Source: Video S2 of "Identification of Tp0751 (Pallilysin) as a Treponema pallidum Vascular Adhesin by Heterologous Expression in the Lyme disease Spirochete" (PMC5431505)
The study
The authors put Tp0751, a surface protein of the syphilis spirochete Treponema pallidum, into a non-infectious, adhesion-attenuated strain of the Lyme disease spirochete Borrelia burgdorferi, and test how the bacteria behave on human endothelium and in mouse skin venules. Comparison strains are the parent, the parent expressing the B. burgdorferi protein BBK32, and an infectious strain.

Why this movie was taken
It is one of three representative flow chamber films (S1-S3). Bacteria expressing GFP (green) are perfused over a confluent monolayer of primary human umbilical vein endothelial cells, labelled with CellMask Deep Red membrane dye (presumably the red channel), at 1 dyn/cm2, a shear stress typical of postcapillary venules. Single panel, live spinning disk confocal imaging, about 14-15 frames per second; the printed clock runs from 0 to about 2 min. A scale bar is shown but its label is not legible. Which strain is in this file is not stated in the caption or frames.

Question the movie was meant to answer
How do the bacteria of this strain behave at the endothelial surface under flow?

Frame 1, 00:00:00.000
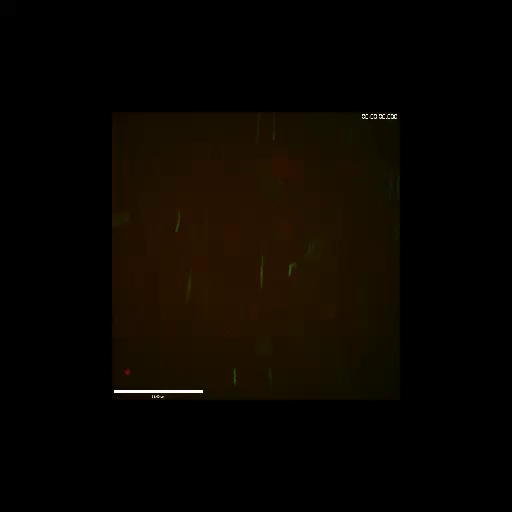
The system is a model venule wall: a confluent sheet of human umbilical vein endothelial cells with GFP-expressing *Borrelia burgdorferi* flowing over it. Spirochetes are long, thin cells whose wave shape and motility come from flagella in the periplasm. To leave the blood, such a bacterium must first catch on endothelium, where surface adhesins form bonds that fluid drag keeps pulling apart. In other work, the fibronectin-binding protein BBK32 supports this capture, letting *B. burgdorferi* slow and move along the surface through transient bonds. The experiment asks whether Tp0751 can give an adhesion-attenuated strain a similar ability at postcapillary shear; this file could show that strain or a comparison strain.

At time zero a handful of bacteria lie near the endothelium, nearly all aligned along one axis, presumably the flow. One shows a crisp wave along its body, so it was probably slow or held during the exposure. Others are smooth, elongated streaks, as expected of cells carried along while being imaged. Another is sharply bent with one blurred end, perhaps anchored at one point or flexing out of focus. CellMask signal is too faint to resolve endothelial borders or junctions. A single frame cannot separate attachment from slow transit, so no adhesion is established yet.

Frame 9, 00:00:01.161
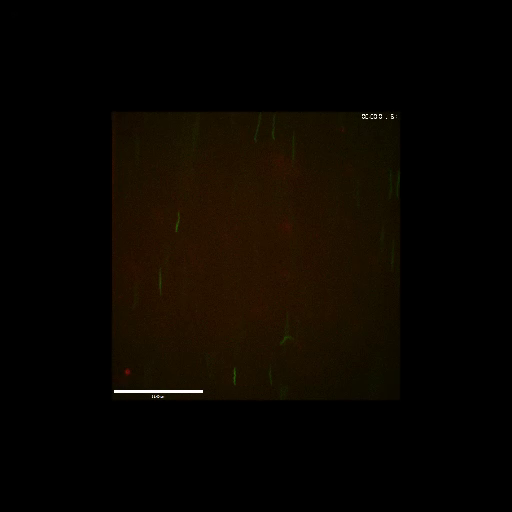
Several spirochetes are already held on the endothelium against the flow, while others are carried past. The wavy cell, its fainter neighbour, the slightly kinked cell and the two pairs near the field edges keep their places for 1.2 s, with only small changes in outline. Drag alone would have swept them away, so bonds or mechanical snagging must hold them, though which adhesin is involved cannot be told. They were in place at the start, so their capture was not seen.

The sharply bent cell travels downstream about three to four held-cell lengths, staying folded, so my suggestion that it was anchored looks wrong. It moves far more slowly than the bacteria seen only as brief streaks. That could reflect short-lived bonds repeatedly breaking and reforming, but fluid within about a micrometre of the wall is also slow at this shear, so its speed alone does not prove an interaction.

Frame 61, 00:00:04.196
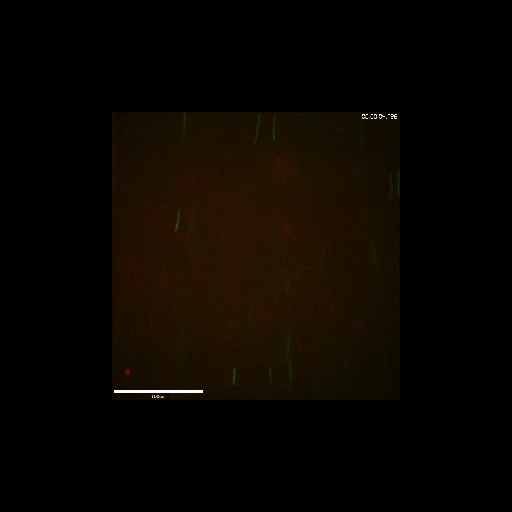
The attached population is stable over these three seconds, with no lasting capture and no loss. All seven spirochetes held at the start, including the two edge pairs and the wavy cell with its neighbour, remain in place, so their attachment has now resisted flow for over four seconds. That favours several bonds per cell, or bonds that re-form before the last one breaks, although snagging is still possible. The kinked bacterium flexes slightly into a smoother curve without moving downstream. Parts of its body are probably free to bend, driven by drag or by its periplasmic flagella.

Meanwhile, bacteria keep arriving as faint, flow-aligned streaks, and none stays. Many are out of focus, so they probably pass above the endothelium, beyond the reach of adhesins. The bent cell moves on by about one held-cell length every 0.2 s, still folded, and leaves past the downstream edge before 1.8 s. That even pace shows no pause or braking bond and fits slow fluid next to the wall. Capture is therefore rare here compared with delivery, but without a strain comparison it cannot be credited to Tp0751.

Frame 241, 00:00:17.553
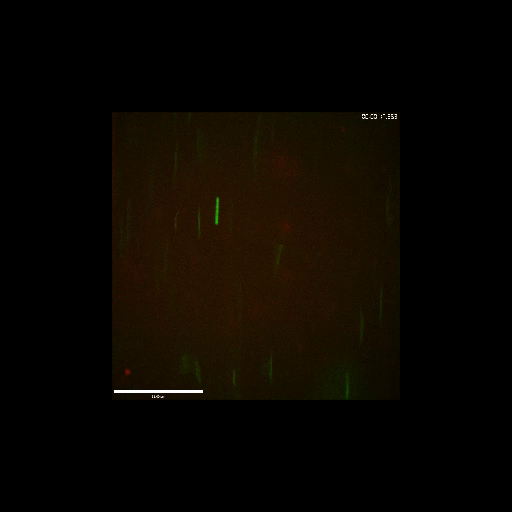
The focus moves off the endothelial surface during this interval, while the bound spirochetes stay where they are. At about 10 s all of them dim together within less than a second, and passing bacteria bright enough to stand out rise at the same moment from about three to about eight per view. A shift of focus slightly up into the fluid explains both, so this is not evidence of more delivery or more interaction.

The kinked and wavy cells keep their places clearly, so their anchorage has now resisted drag for more than 17 s. The edge pairs and the wavy cell's neighbour are much fainter but remain detectable at their sites, so they have not detached. The outermost cell of the side pair, cut by the field edge, loses its downstream half from view at about 5.7 s; it may have swung out of the field or released part of its body. The kinked cell changes curvature without shifting downstream, which fits a body tethered over only part of its length.

None of the passing streaks is seen to settle. One exceptionally bright, straight object has just appeared; it could be a bacterium newly caught or merely passing, and its arrest is unproven.

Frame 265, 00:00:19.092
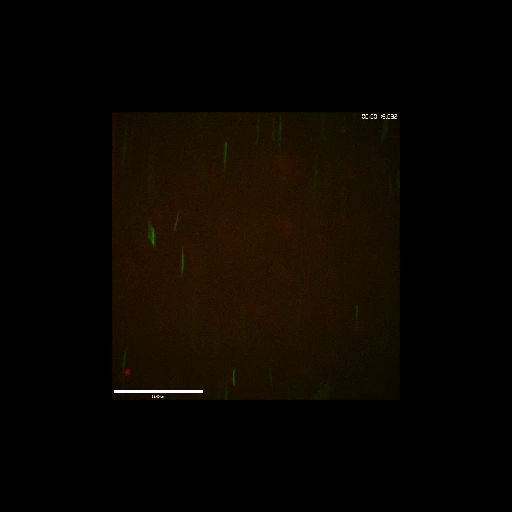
Delivery of spirochetes continues without new lasting capture, while earlier attachments hold. The bright straight object was most likely in transit: a similarly bright one lies about six of its lengths downstream roughly 0.2 s later, then none is seen. At that speed its rod shape may be largely motion smear, so it says little about adhesion.

The kinked and wavy cells keep their sites, extending their attachment past 19 s, and the kinked cell again bends only slightly. Faint signal also recurs at the sites of the upstream pair and the wavy cell's neighbour, as expected for cells that dimmed through focus and never detached.

Passing bacteria cross as aligned streaks, broad slanted smears and, once, a bent form. The slanted smears probably come from cells lying partly across the flow, as expected when long, flexible cells tumble in shear. None is followed into arrest, though bonds lasting a fraction of a second could be missed.

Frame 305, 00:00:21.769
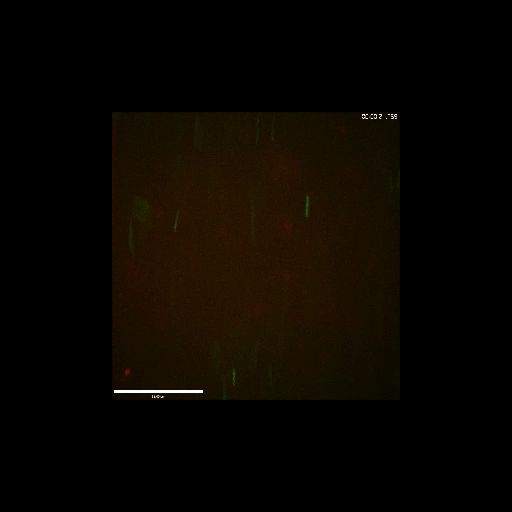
The endothelium keeps its small set of bound spirochetes while delivered bacteria continue past. The kinked and wavy cells remain at their sites beyond 21 s, and the upstream pair, the pair at the side edge and the wavy cell's neighbour are detectable where they began. All seven original attachments have therefore probably survived, and the earlier dimming now looks even less like detachment. The wavy cell's body wave is resolved again, as expected for a nearly stationary cell, although this does not show whether its flagella are rotating.

Passing bacteria appear as streaks or diffuse patches at varying depths, and none can be followed into lasting arrest. Bright, straight objects appear in several separate places, but none persists. Their uniform brightness and blunt ends could come from compact fluorescent bodies smeared by motion, perhaps clumped or rounded bacteria, rather than bound wavy cells. Durable attachment thus remains far rarer than passage, with the strain still unknown.

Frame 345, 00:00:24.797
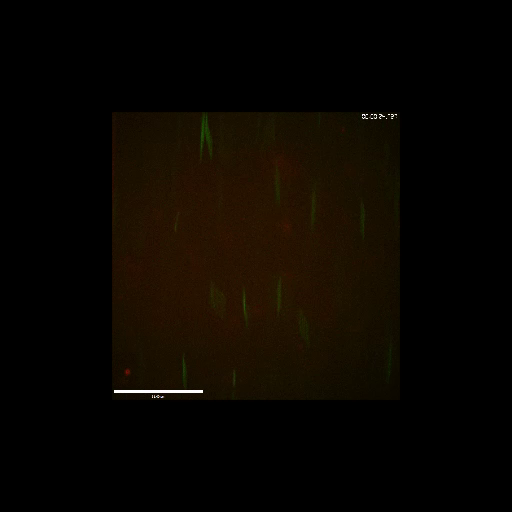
The spirochete traffic over the endothelium thickens, yet the bound population gains no visible recruit. The kinked and wavy cells keep their sites past 24 s. At about 23.7 s a brighter, broader streak overlaps the kinked cell's site; soon afterwards only the faint kinked cell remains there, so the overlapping bacterium most likely passed by without dislodging it or staying. The upstream pair is detectable until about then, but is not clear now.

About ten passing bacteria are now visible, most as tapered streaks roughly twice a held cell's length, which fits body length plus movement during exposure. Broad slanted smears again suggest cells lying partly across the flow, and the V-shaped pair of streaks could be one folded cell or two neighbours. The held cells' dimming favours focus slightly above the endothelium, although delivery may also have risen. More visible bacteria therefore does not mean more adhesion, and brief tethers remain undetermined.

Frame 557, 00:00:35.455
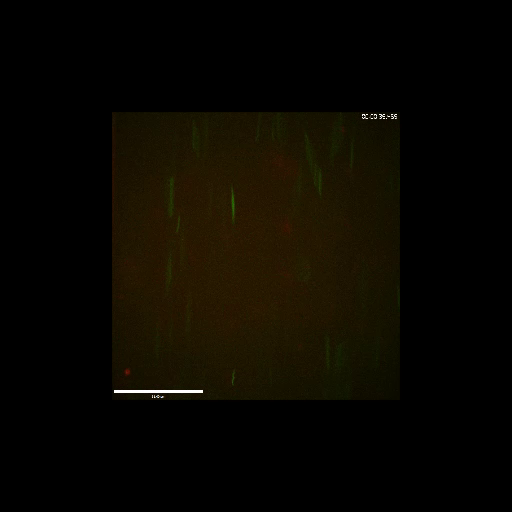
The long-lived attachments endure while delivery continues, about 14.7 s on by the printed clock, which reads roughly 39.5 s. The wavy and kinked spirochetes are still held, so their anchorage has outlasted nearly 40 s of drag. The kinked cell is not perfectly fixed, however. Between about 27 and 36 s it swings briefly sideways, then settles with its upstream end about 0.15 body length, and its downstream end about 0.1 body length, further downstream. Because both ends shift the same way while CellMask-channel landmarks stay put, a small slip is likelier than bending alone, as if some bonds let go and others formed slightly downstream; tilting through focus could still contribute.

Faint signal near the upstream edge recurs at the same two spots, so the upstream pair had only dimmed by 24.8 s and remains bound. The wavy cell's neighbour and the inner cell of the side pair are very faint but also still in place.

Bacterial traffic fluctuates, becoming sparse near 34.6 s before recovering. Streaks and bright rods appear without becoming fixed, so more passing cells still yield no visible lasting capture.

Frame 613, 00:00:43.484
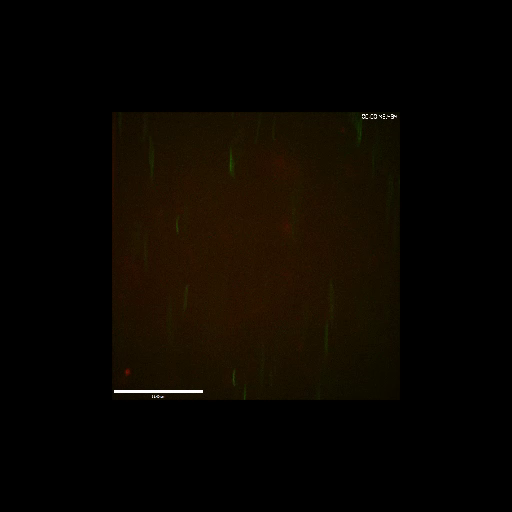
The same few endothelial attachments persist to 43.5 s on the printed clock, while the bacteria passing between them still yield no visible lasting capture. The kinked and wavy spirochetes keep their sites, and the faint upstream pair is detectable at its original spots, strengthening the view that it dimmed rather than detached.

Attachment does not immobilise the whole cell. The kinked bacterium alternates between a tilted, nearly straight form and a shallow arc. It travels no further downstream now, but its upstream end does not return to where it was before the previous interval's shift, which fits a small slip followed by renewed holding better than a passing bend. The wavy cell now looks like a smooth arc. Because *B. burgdorferi* has a largely flat body wave, rolling about its long axis could hide the wave; flagellar rotation, fluctuating drag or slight defocus could each contribute.

Passing cells still change position too much between views to be followed into arrest. The long-lived bonds therefore show that attachment can last, but not how often it begins or which adhesin sustains it.

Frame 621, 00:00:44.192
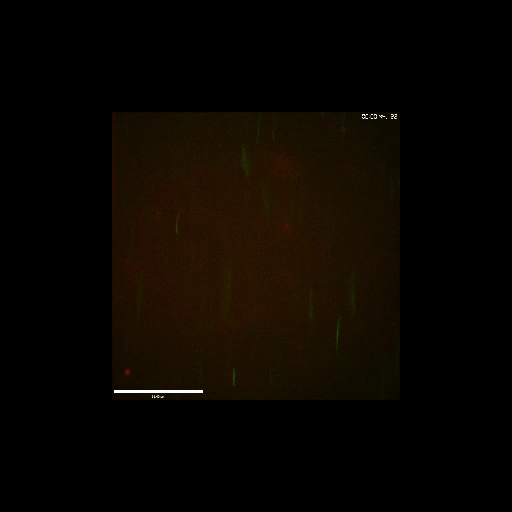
Drag over this 0.7 s neither removes the bound spirochetes nor produces a new lasting attachment. The kinked and wavy cells keep their sites past 44 s. Faint signal also persists at the sites of the upstream pair, the side pair and the wavy cell's neighbour, so most or all of the original attachments have probably survived.

The kinked cell's downstream end stays put while its upstream end becomes visible farther along and tilts slightly. That end probably bends or rises through the focal plane. A cell held only by its downstream tip should be swung round by the flow, so it probably has further contacts along its body. The wavy cell is straighter again with a hint of undulation, compatible with rolling or flagellar motion but proving neither.

The bright passing cell is gone, and different streaks and a broad smear appear elsewhere. A brief, diffuse GFP-channel brightening at about 43.7 s left the held cells in place and is probably optical, so it is not evidence of increased delivery.

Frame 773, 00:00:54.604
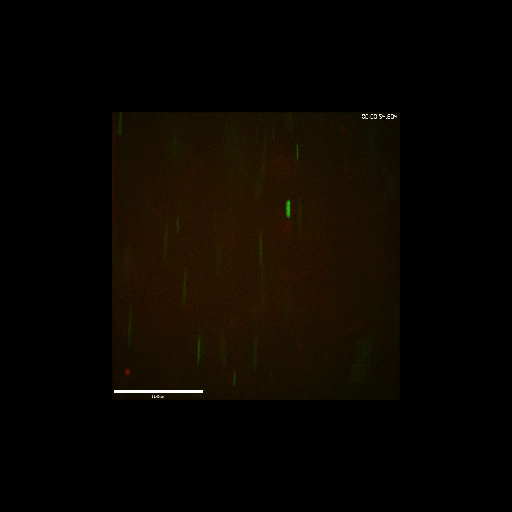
The original attachments withstand another 10.4 s of drag, with no visible lasting capture. The kinked and wavy spirochetes stay at their sites, so their anchorage now approaches 55 s. Traces of the upstream pair, the side pair and the wavy cell's neighbour suggest that those cells also remain. The kinked cell is fainter and nearly straight but has not moved downstream, so bending or defocus is likelier than release.

Delivery fluctuates, with traffic thinning and recovering more than once. The broad rectangular smear probably comes from a bacterium lying across the flow: its width is about one held-cell length, and its longer side would record travel during exposure. A similar smear about 1.7 s earlier was much shorter along the flow, fitting a slower cell nearer the endothelium, where shear flow is slower.

A very bright rod and a short, sharp cell upstream of it have just appeared. Either could be slow or briefly tethered, but neither was there in the preceding views, so arrest is unproven.

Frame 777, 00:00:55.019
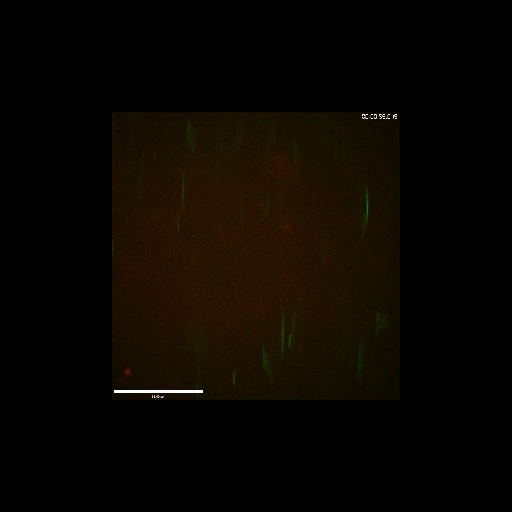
The flow carries both of last frame's candidates past the endothelium, so neither was caught. The short, sharp cell can probably be followed over two similar steps of about six, then nearly seven, held-cell lengths in 0.4 s. Such steady travel gives no sign of a pause or braking bond, though a very brief one could be missed. The very bright rod covers about eight lengths in roughly 0.2 s, then is gone, presumably out of the field.

My suggestion that either might be slow or tethered therefore looks wrong: a crisp, short outline is not evidence of attachment here. The faster object is also the longer one, which fits motion smear of compact bodies, perhaps rounded or clumped bacteria, lying at different heights in the shear.

Meanwhile, the kinked and wavy spirochetes keep their sites past 55 s, with traces of the upstream pair. Streaks and slanted smears turn over around them without visible lasting capture.

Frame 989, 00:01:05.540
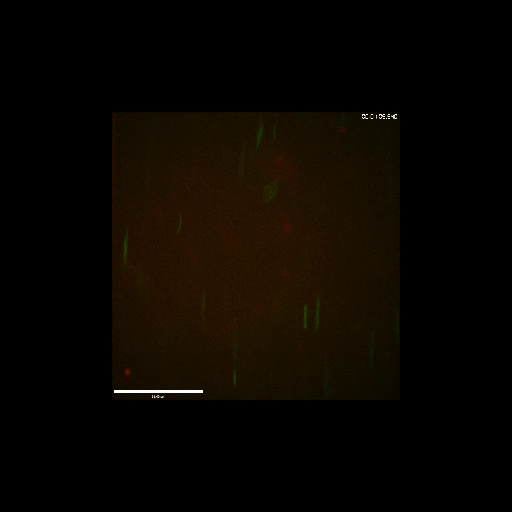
The bound spirochetes keep resisting drag to about 69.5 s on the printed clock, some 14.5 s after the last view, while delivery again adds no visible lasting attachment. The wavy cell keeps its site but now looks nearly straight. The kinked cell repeatedly changes between a faint arc and a straighter, tilted rod and is now a smooth arc. Its downstream end has hardly moved while the upstream half shifts sideways, so it is still tethered along part of its body, with drag or flagellar activity probably moving the rest. A short, faint cell also persists at one site of the upstream pair; the other site is overlapped by a brighter streak.

Passing bacteria replace one another completely between views. The broad diamond-shaped smear near the upstream pair fits a cell lying obliquely to the flow and probably tumbling in shear. Two parallel rods have just appeared well away from any held cell; as with earlier crisp rods, this is no evidence of capture.

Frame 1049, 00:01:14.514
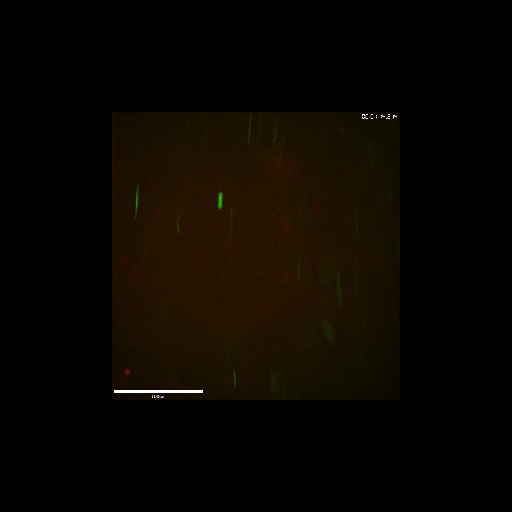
Flow over the endothelium continues to about 74.2 s on the printed clock without removing the long-held spirochetes or adding a visible lasting attachment. The kinked cell's curvature turns over more than once: it mostly bows to one side, but takes the opposite, tilted bow for single views near 72.1 and 73.8 s and is back within about 0.2 s each time. Its centre shifts by only a small fraction of its length. Rolling of a flat, curved cell about its long axis could turn the arc over, as could a bend passing along the body. The movie cannot say whether flagella or fluctuating drag drives this, but either way its tethers leave much of the body free to move.

The wavy cell holds its site and regains slight undulation, and faint signal recurs at the upstream pair's sites. A streak overlaps the kinked cell at about 71.5 s without dislodging it or staying. The two parallel rods are gone, so they were passing. The bright, blunt rod beyond the kinked cell has only just appeared, giving no evidence of capture.

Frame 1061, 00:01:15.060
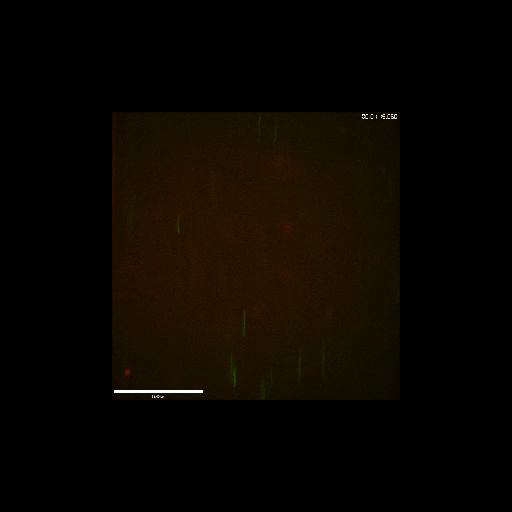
The endothelium retains its bound spirochetes while free ones are swept past within a view or two. The kinked cell keeps its site and stays bowed to the same side throughout this interval, so its turning over is intermittent and includes pauses. Both members of the upstream pair are present throughout, and faint signal persists at the site of the wavy cell's neighbour, strengthening the case that these cells never detached.

The bright blunt rod was in transit: it travels about six held-cell lengths downstream between neighbouring views, then is gone. A tapered streak nearer the side edge probably covers about seven. Both lengths fit one short exposure: the rod as a compact body plus smear, the streak as a full-length, flow-aligned spirochete plus a similar smear. Neither shows a sign of braking by adhesins.

A streak now overlaps the upstream end of the wavy cell. It has only just appeared, so it is most likely passing, and contact between the two bacteria is unproven.

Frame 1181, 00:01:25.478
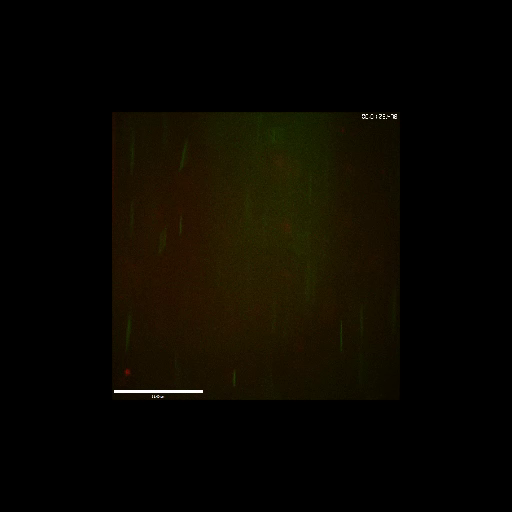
The bound spirochetes stay on the endothelium for roughly another 8 s, to about 83.5 s as I read the printed clock, with no visible lasting capture. The wavy cell keeps its site; the streak that overlapped it is gone, so that bacterium passed without dislodging it or staying. The kinked cell alternates between a straight rod, a tilted form and an arc, and is now nearly straight with no clear downstream travel. Its arcs bow mostly to the same side as in the last view, as a partly tethered cell rolling or flexing around a preferred posture could do. Streaks also overlap its site in passing. At least one of the upstream pair persists, though haze now hides detail there.

That broad GFP-channel haze, stretched along the flow, has just appeared and leaves the held cells unchanged. It probably comes from a bright clump passing far above the focal plane, which could also explain the brightening at 43.7 s, but stray light is possible. Neither indicates adhesion.

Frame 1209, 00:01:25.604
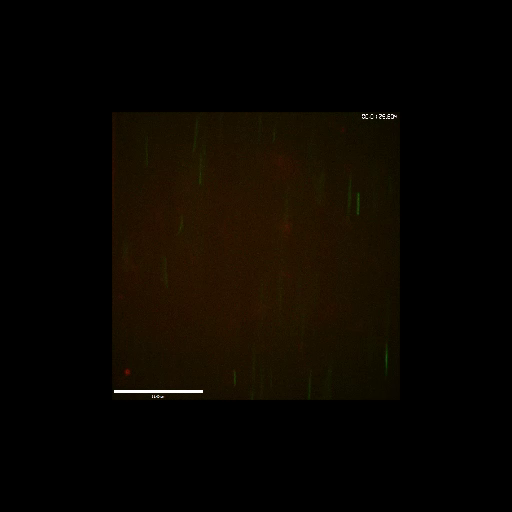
The kinked spirochete turns its bow over again and again while staying tethered. Over about 2.1 s by the printed clock (roughly 83.5 to 85.6 s) it begins nearly straight; then, from about 84.6 s, the bow changes side in every successive view, about 0.2 s apart, giving five reversals within a second. The true rate could be faster still. Such rapid, repeated turning fits rolling of a curved cell or bends passing along its body. Neither flagellar activity nor fluctuating drag is ruled out, but the bonds plainly leave much of the cell mobile.

The wavy cell also holds, with slight undulation. Both members of the upstream pair are clear again now that the haze has gone, so they were only obscured. That haze vanished within about 0.3 s and a weaker one came and went near 84.5 s, strengthening the idea of bright clumps passing above the focal plane, though stray light remains possible.

Free bacteria still turn over completely between views, and the paired bright rod and streak have only just appeared, so no new capture is established.

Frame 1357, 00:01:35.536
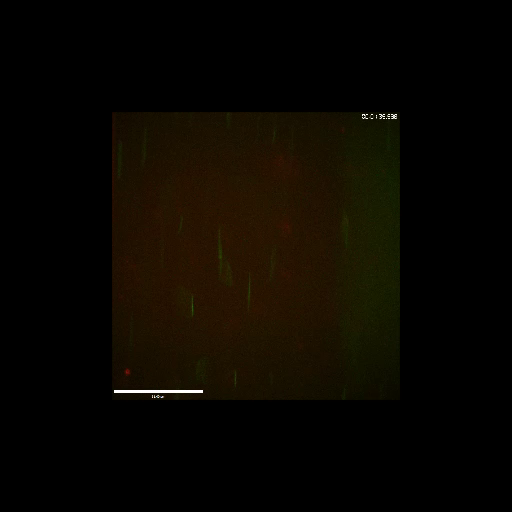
The long-held spirochetes survive another 10 s of drag, to about 95.9 s, and the endothelium still gains no visible lasting attachment. The wavy cell keeps its site, one member of the upstream pair is clear, and the other member and the wavy cell's neighbour are faint at best. The kinked cell now bows about equally often to either side, passing through straighter forms, and ends tilted without travelling downstream. A streak overlapped it at about 27 s past the minute and then left, so that bacterium neither dislodged it nor joined it.

The paired rod and streak were gone within 1.7 s, so they were probably passing. At about 94 s a slanted, finely striped smear crossed near the upstream pair; it probably came from a cell lying oblique to flow, with each in-focus wave crest drawing its own stripe during the exposure.

The haze along one side has only just appeared. Its long, flow-aligned edge fits a fast, bright clump far above focus, or stray light, not adhesion.

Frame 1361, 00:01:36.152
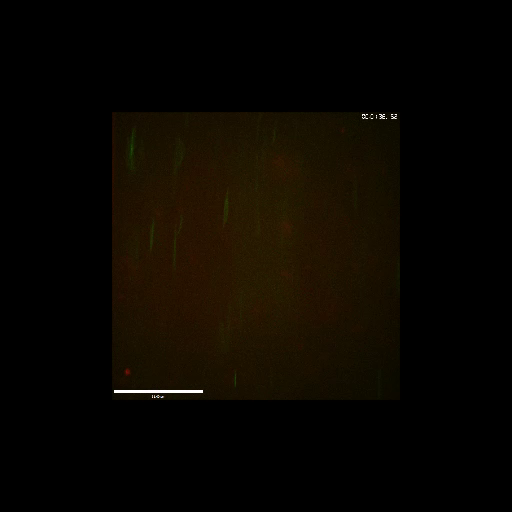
Drag over this fraction of a second, about 0.2 to 0.3 s, leaves the long-held spirochetes in place, and the endothelium gains no visible lasting attachment. The kinked and wavy cells keep their sites past 96 s. One member of the upstream pair also remains, while the wavy cell's neighbour is barely detectable. The kinked cell is still tilted but now shows a slight undulation, so a body wave is probably turned partly into view. Rolling or flagellar activity could do this, though one view cannot show either. A streak lies against its downstream half; it has only just appeared, so contact or capture is unproven.

The other crisp rods and streaks from the last view are gone, so those bacteria were passing rather than held.

The side haze has cleared, and a weaker, flow-aligned haze now lies over mid-field. Its appearance in a different lane across the flow favours separate bright clumps far above focus over a fixed reflection, although stray light remains possible.

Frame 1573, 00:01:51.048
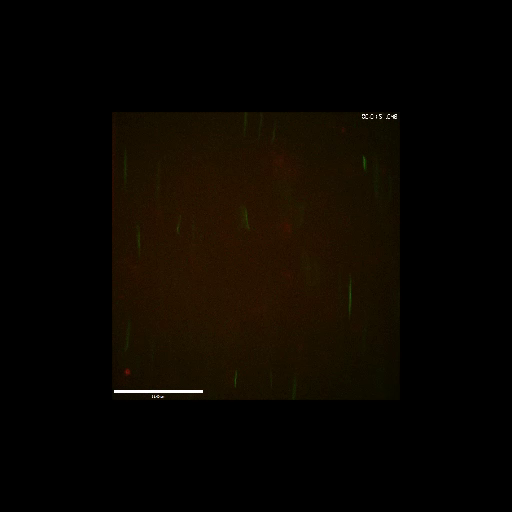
Six of the original seven spirochetes prove to be still bound. From about 97.8 to 104 s the focus returns toward the endothelial surface, and the kinked and wavy cells, the wavy cell's neighbour, both members of the upstream pair and the inner cell of the side pair all sharpen at their sites before dimming again. Their long fading was therefore defocus, not detachment. The outermost side cell does not reappear at the field edge, so it has either detached or slipped out of view.

The same refocusing shows where the traffic is: bright passing bacteria drop from about nine to fewer than three per view, then return to about eight as the held cells dim. Most passing cells thus travel above the surface, out of reach of adhesins.

The kinked cell passes from a pronounced curve through straighter forms to a shallow arc and stays held, so it remains partly tethered and mobile. The streak that lay against it was gone within about 2.5 s, so that bacterium was not lastingly caught.

A new fan-shaped smear beside a sharp, slanted edge, away from any held cell, probably records a bacterium turning in the shear during exposure. Pivoting on a brief tether could look similar, so capture is unproven.

